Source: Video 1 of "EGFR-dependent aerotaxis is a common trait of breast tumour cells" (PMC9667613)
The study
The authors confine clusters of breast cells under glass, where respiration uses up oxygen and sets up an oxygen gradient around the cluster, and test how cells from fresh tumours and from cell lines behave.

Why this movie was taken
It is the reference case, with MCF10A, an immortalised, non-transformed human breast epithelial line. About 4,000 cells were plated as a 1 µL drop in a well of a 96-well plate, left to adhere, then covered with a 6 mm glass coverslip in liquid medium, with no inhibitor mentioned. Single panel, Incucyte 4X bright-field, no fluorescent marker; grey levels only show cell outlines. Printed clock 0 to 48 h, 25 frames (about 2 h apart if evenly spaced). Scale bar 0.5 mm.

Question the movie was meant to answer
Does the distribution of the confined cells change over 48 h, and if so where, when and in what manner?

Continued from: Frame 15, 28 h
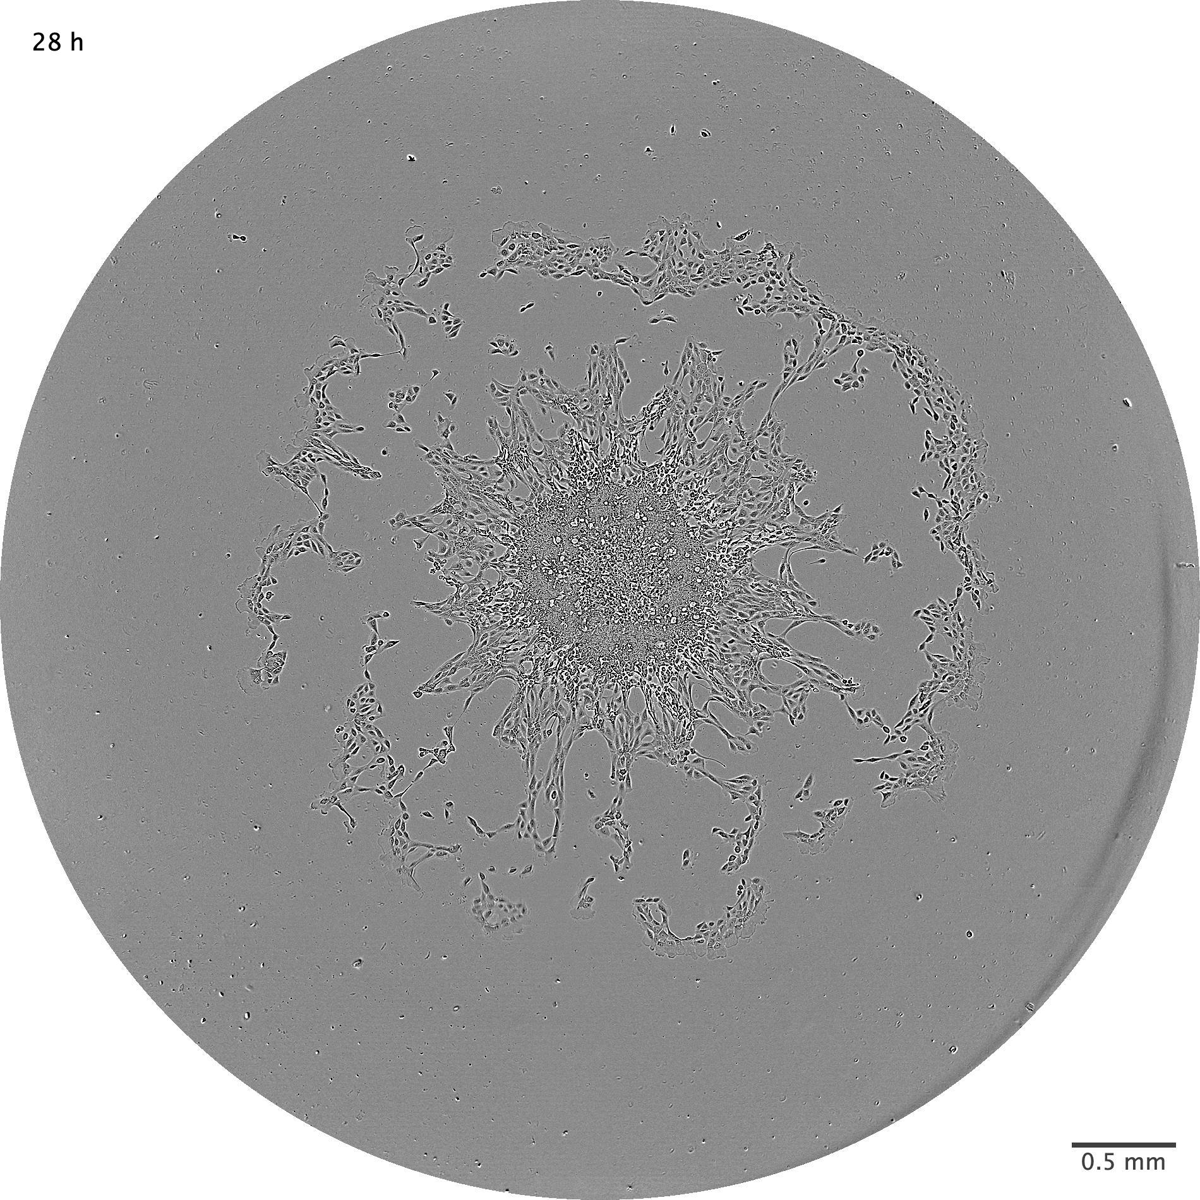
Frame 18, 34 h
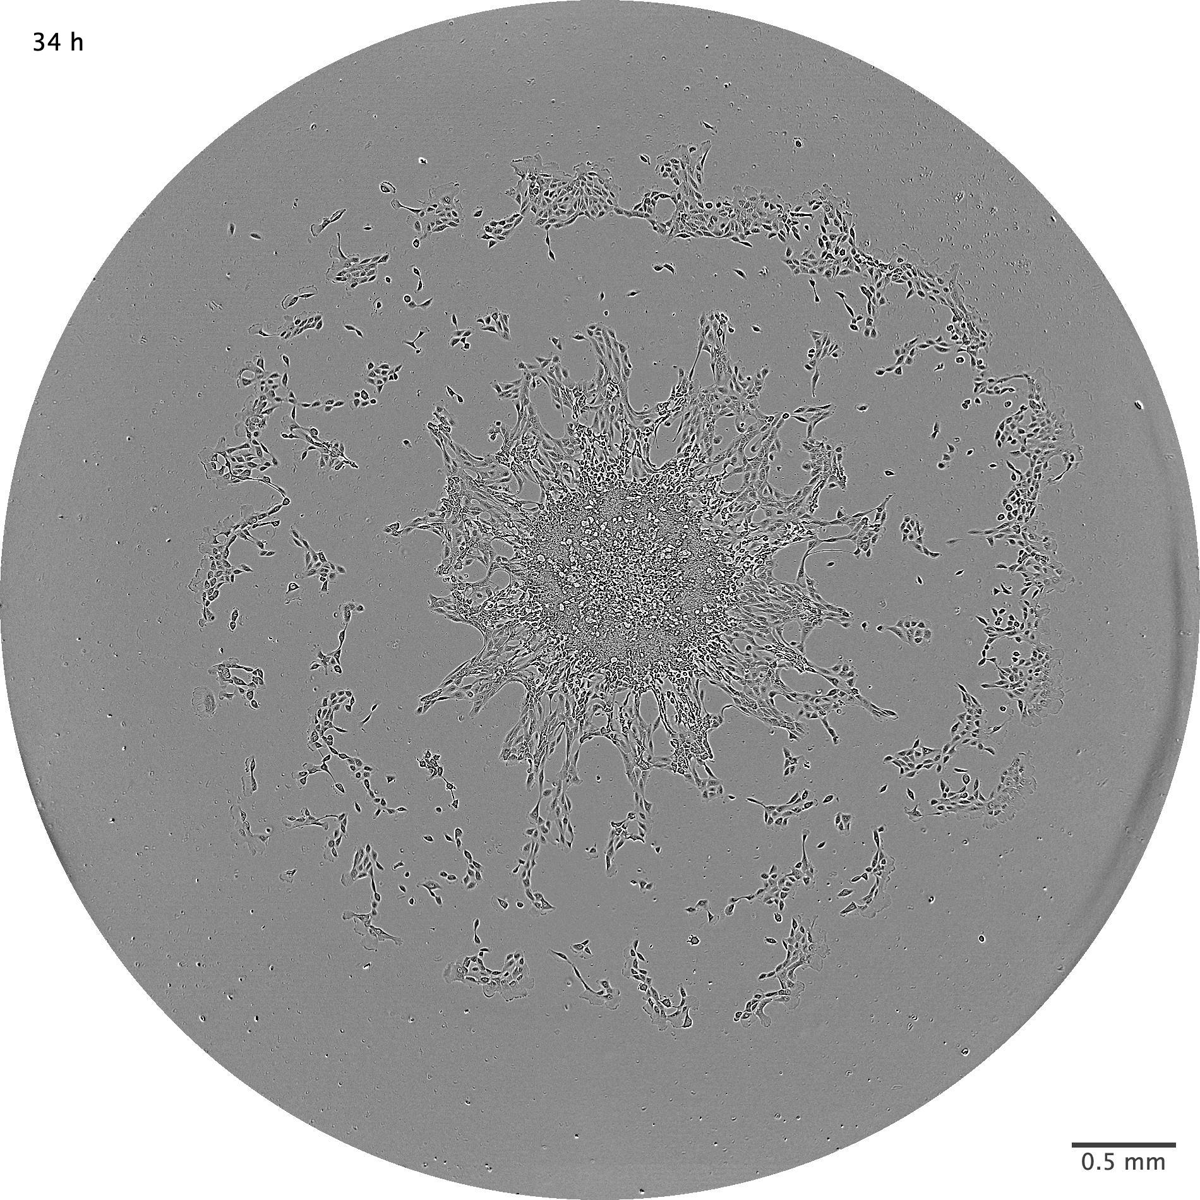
The separated ring keeps migrating outward but is now breaking up laterally into clusters. Its diameter grows from about 3.6 to 4.3 mm, so the front averages roughly 55 µm per hour. The last tethers to the centre part by 34 h, yet speed does not drop, so rim cells must generate their own traction. The circumference lengthens by nearly a fifth, and the gaps show that neither division nor cell spreading keeps pace with it everywhere. The upper arc stays largely joined, while the rest fragments, so lateral contacts now prove less durable than I suggested. Looser junctions would also fit the epithelial-mesenchymal transition markers found in confined MCF10A cells elsewhere [PMC6208388], though nothing here reports them.

Even isolated clusters keep broad, thin lamellae on their outward side, with few obvious turns inward. This argues that each reads an outward cue, perhaps oxygen, or remembers its polarity. Clusters and single cells shed into the gap still move outward, but more slowly the closer they lie to the core, typically 15-30 µm per hour in the inner gap against about 50 in the ring.

The inner mass barely widens: one strand's tip cluster breaks free and advances while its stump shortens. Its granular centre stays near 1 mm wide, so low oxygen or damage may be limiting it.

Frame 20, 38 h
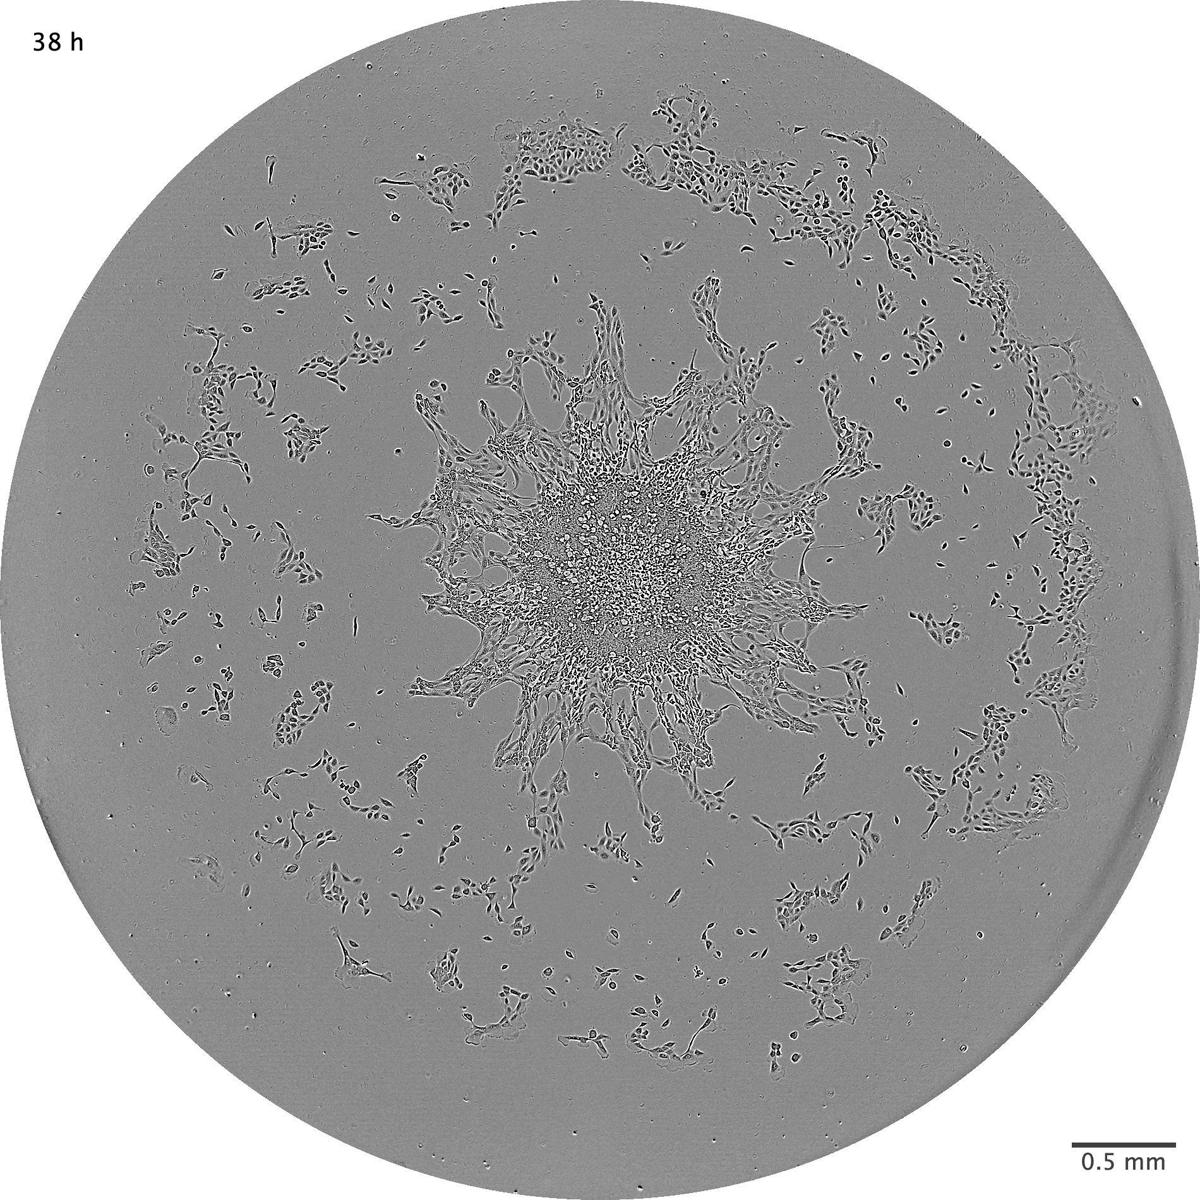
The ring keeps migrating outward while dissolving into clusters and single cells. Its diameter grows from about 4.3 to 4.7-4.8 mm, so the front averages roughly 60 µm per hour, about the same as over the previous hours: the acceleration that followed release from the centre has levelled off. Front cells probably now move near the speed their own traction allows.

The upper right stays fairly dense and joined, whereas the opposite side disperses into a broad, sparse belt. Small lamella-bearing groups lead it and slower cells trail behind, so collective contact helps keep the band narrow but is not needed for outward movement. Groups nearer the core move at about half the front's speed, which by itself spreads the belt; less oxygen or a shallower gradient there could explain it, though neither is measured. The single cells in the gap show no consistent orientation, so their individual bias remains uncertain.

The inner mass keeps supplying emigrants: one strand's tip breaks away and meets a slower cluster ahead, while another elongates outward at about 40 µm per hour on a thinning stalk. The granular centre stays near 1 mm wide, with rounded, dark-edged cells now prominent through its middle, consistent with cells that are immobilised or damaged, though not proof of it.

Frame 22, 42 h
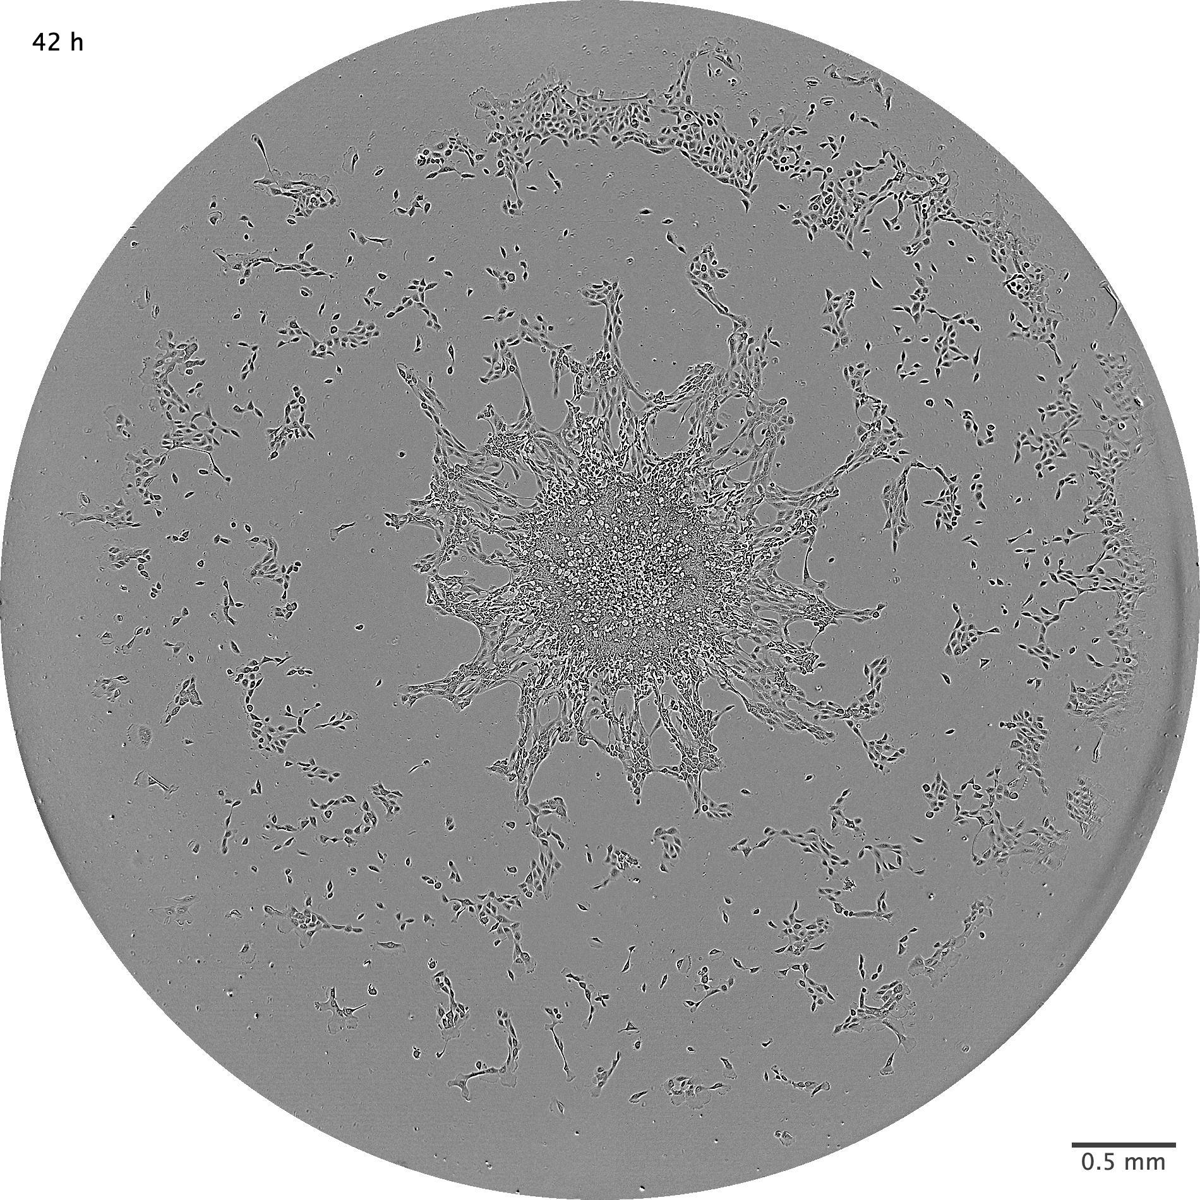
The ring keeps moving outward, but its lateral contacts both break and re-form. Its diameter grows from about 4.7-4.8 to roughly 5.1 mm, so the front averages around 45-50 µm per hour, somewhat slower than before. The slowing is modest and appears even where open substrate remains ahead, so an obstacle is unlikely; loss of collective traction, a changing oxygen gradient, or error across a ragged front could explain it.

Two upper arcs fuse into one band whose edge is drawn smooth between them, so dispersal there does not reflect permanent loss of adhesion. On the side where the front is nearest the edge of the imaged field, leading cells remain broad and flattened, whereas followers loosen and more single cells occupy the widening belt.

The inner mass still sheds cells: a lower strand's tip separates and its stump shortens, while an upper tip advances about 40 µm per hour on a thin stalk. The granular centre remains near 1 mm wide, with no visible recovery of its boundary cells into a spreading sheet.

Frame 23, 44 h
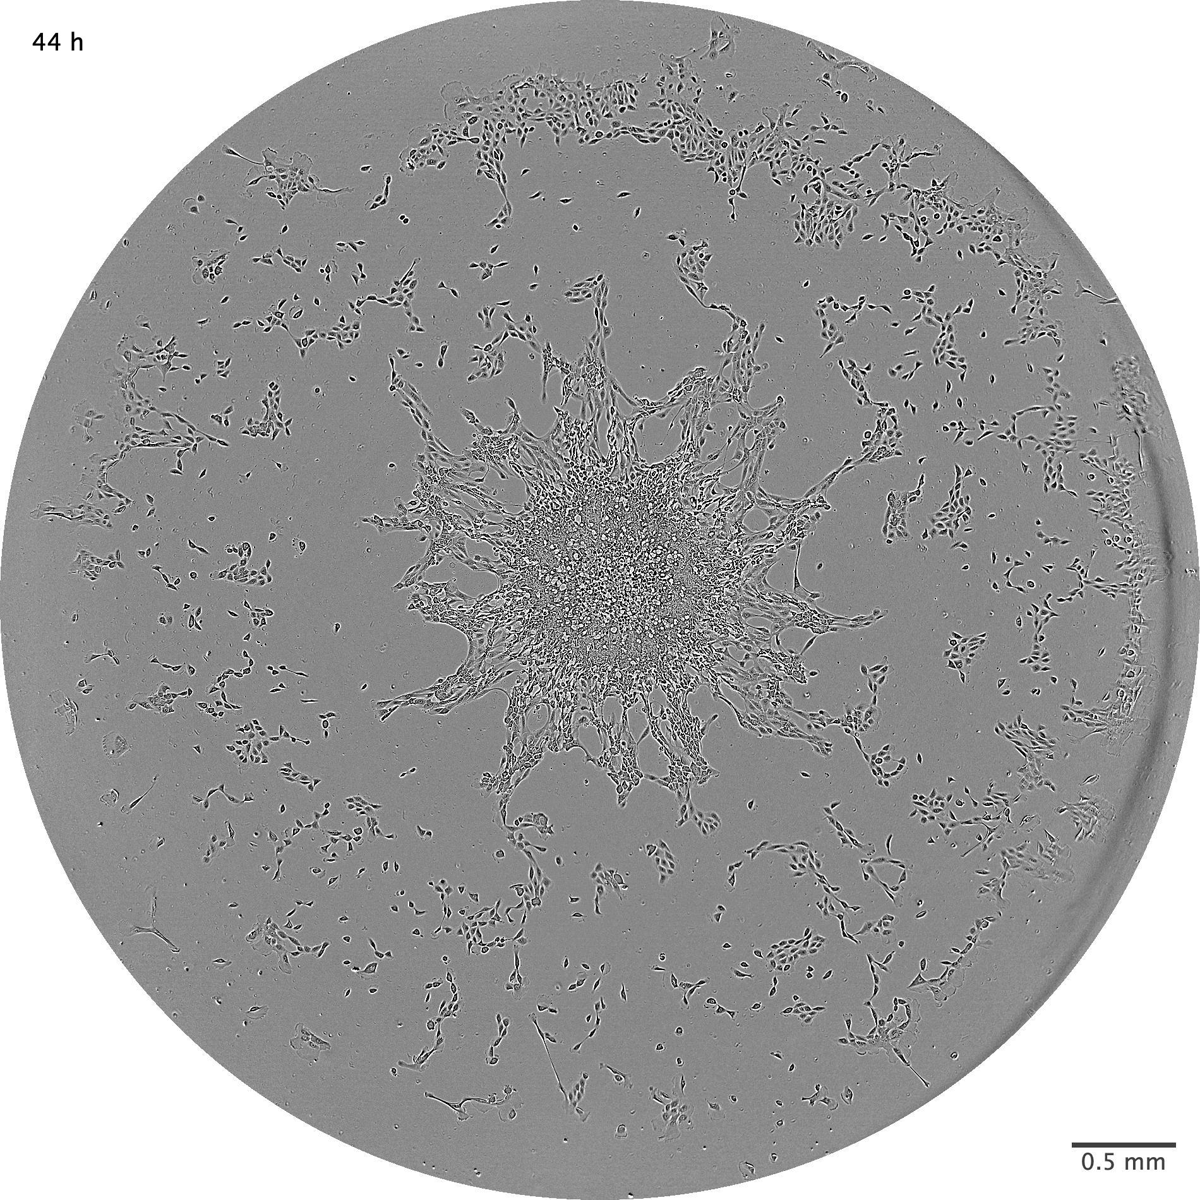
The ring keeps migrating outward, and on one side the lamellae of its leading cells now nearly touch a smooth dark band near the edge of the imaged field. This band is probably shading near the well's edge rather than the coverslip's rim: in the tumour-cell movies of the same study the rim is a sharp, chipped line, and a similar smooth band lies inside it. The diameter grows from about 5.1 to 5.3 mm, so the front advances at roughly 45-50 µm per hour. Beside the band, cells form a narrow line with broad lamellae facing outward. Oxygen should rise in that direction, since the true rim cannot be far beyond. Elsewhere, groups still advance over open substrate.

Junctions keep remodelling. The fused upper band loses its smooth edge and opens small gaps, so that tension was short-lived. Nearer the centre, an arched bridge between two clusters breaks, while a lower strand appears to touch its shed cluster again by a thin process. Several cells below drag long tails, suggesting slow rear detachment. The granular centre remains near 1 mm wide.

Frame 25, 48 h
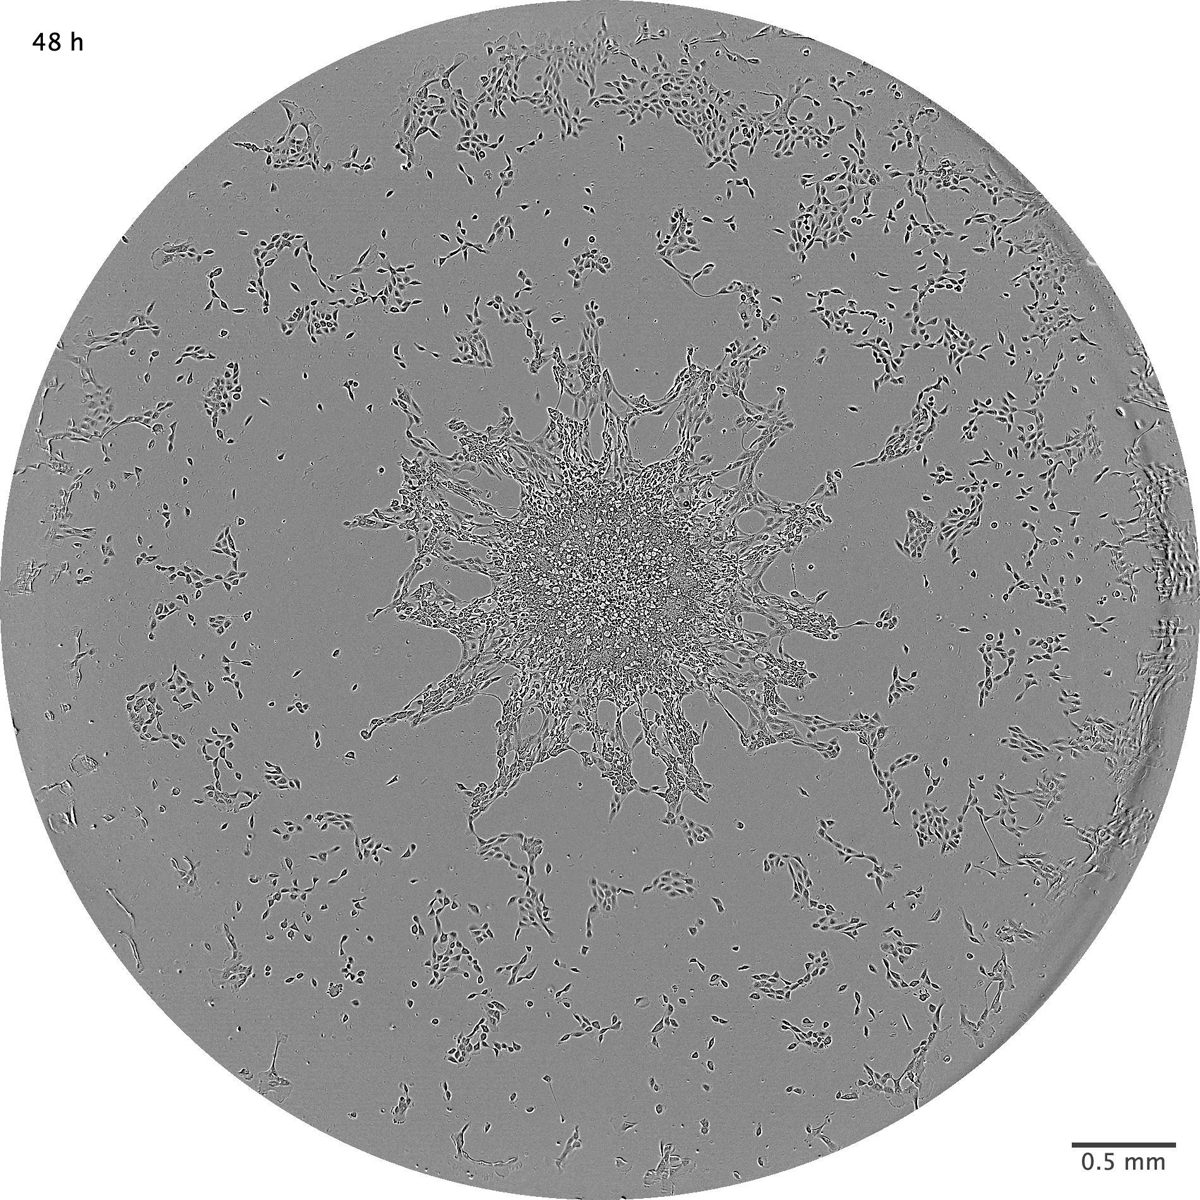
The ring's outward migration has now carried its cells to the edge of the imaged field. On one side, leading cells reach the smooth dark band by 46 h and cross it by 48 h without stopping; above, some leave the view. The diameter of about 5.5 mm is therefore a lower limit, and the final front speed cannot be read on the near sides; where the front still has room it advances at roughly 40 µm per hour. Cells look densely stacked at the band, but optical distortion there makes crowding hard to judge, and their arrival at the coverslip's rim is not shown. The upper band's front moves faster than its rear, so it widens and loosens.

The inner mass still emits cells rather than expanding: several strand tips detach, and one on the right leaves with a tail pointing back at its shortened stump. The core remains near 1-1.1 mm wide, and rounded, dark-edged cells mixed with bright bodies now occupy most of it, leaving little of the fine grain it began with.

Over 48 h, a compact island became an outward-moving ring, then a dispersed belt, plus a stalled core that changed from its middle outward. The pattern fits oxygen-guided migration by non-transformed cells, but without oxygen measurement or an uncovered control in this movie, persistent polarity or other gradients remain possible.

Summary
These epithelial cells, presumably MCF10A, turn a compact island into an outward-moving ring around a largely stationary core. Under glass, respiration should deplete oxygen most at the centre, giving cells a possible outward cue, though nothing here reports oxygen. From 0 to 10 h the island spreads as a cohesive sheet, its front advancing about 25 µm per hour. At 10-16 h gaps open behind the front, probably because rim cells pull faster than followers can fill the space. Radial strands part at 18-28 h, leaving a narrow ring, and the last tethers part by 34 h. The front speeds up to about 60 µm per hour by 30-38 h, so freed cells generate their own traction, then slows modestly to about 45-50. After 34 h the ring breaks into clusters and single cells, which still spread outward and reach the edge of the imaged field at 46-48 h. The inner mass sheds clusters but barely widens; its core stays near 1 mm across while rounded cells come to fill it from the middle outward.

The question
Yes: the confined cells redistribute from a central island 1.6 mm wide into a peripheral belt at least 5.5 mm wide plus a residual core. The movie answers where, when and how clearly. The 0 h frame shows the island, 16 h the torn sheet, 28 h the ring, and 42 and 48 h the dispersed belt. Movement is outward on all sides, collective at first and looser later.

It answers why only partly. Persistence after detachment and widening gaps disfavour crowding or free space alone, and fit oxygen guidance. Retained polarity, nutrients or secreted factors remain possible in this movie, which has no oxygen measurement or uncovered control. Earlier work on confined MCF10A cells supplies these: uncovered cells migrated with less directionality, and cells that cannot respire did not migrate directionally under glass unless mixed with respiring cells [PMC6208388]. That favours oxygen, without proving it for each step seen here.

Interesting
First, the front more than doubles its speed as its tethers break (16-34 h), so followers may act as drag. Covered Dictyostelium colonies instead form a ring that moves at constant speed [PMC8378850]. I am fairly sure of the timing, less of the cause; a changing oxygen gradient could also do it. Laser-cutting strands early, or inhibiting myosin, while tracking front speed would test it.

Second, the finely textured core is distinct from 0 h, scarcely widens, and from about 12 h gathers rounded, dark-edged cells and bright bodies that spread from its middle outward. In the same study's tumour-cell movies the centre thins into strands instead. Early damage, hypoxic arrest, crowding or death could each explain this. I am sure of the texture, not of viability. Viability and hypoxia dyes, then lifting the coverslip to see whether these cells resume spreading, would separate them.

Third, outward speed is graded and contacts are uneven: groups near the core move at half the front's speed or less, arcs fuse by 42 h and loosen by 44-48 h, and the upper-right belt stays denser than the lower-left. I am confident of the pattern. Local oxygen, film thickness or plating density could cause it. Live E-cadherin imaging with oxygen mapping and deliberately off-centre islands would test this.

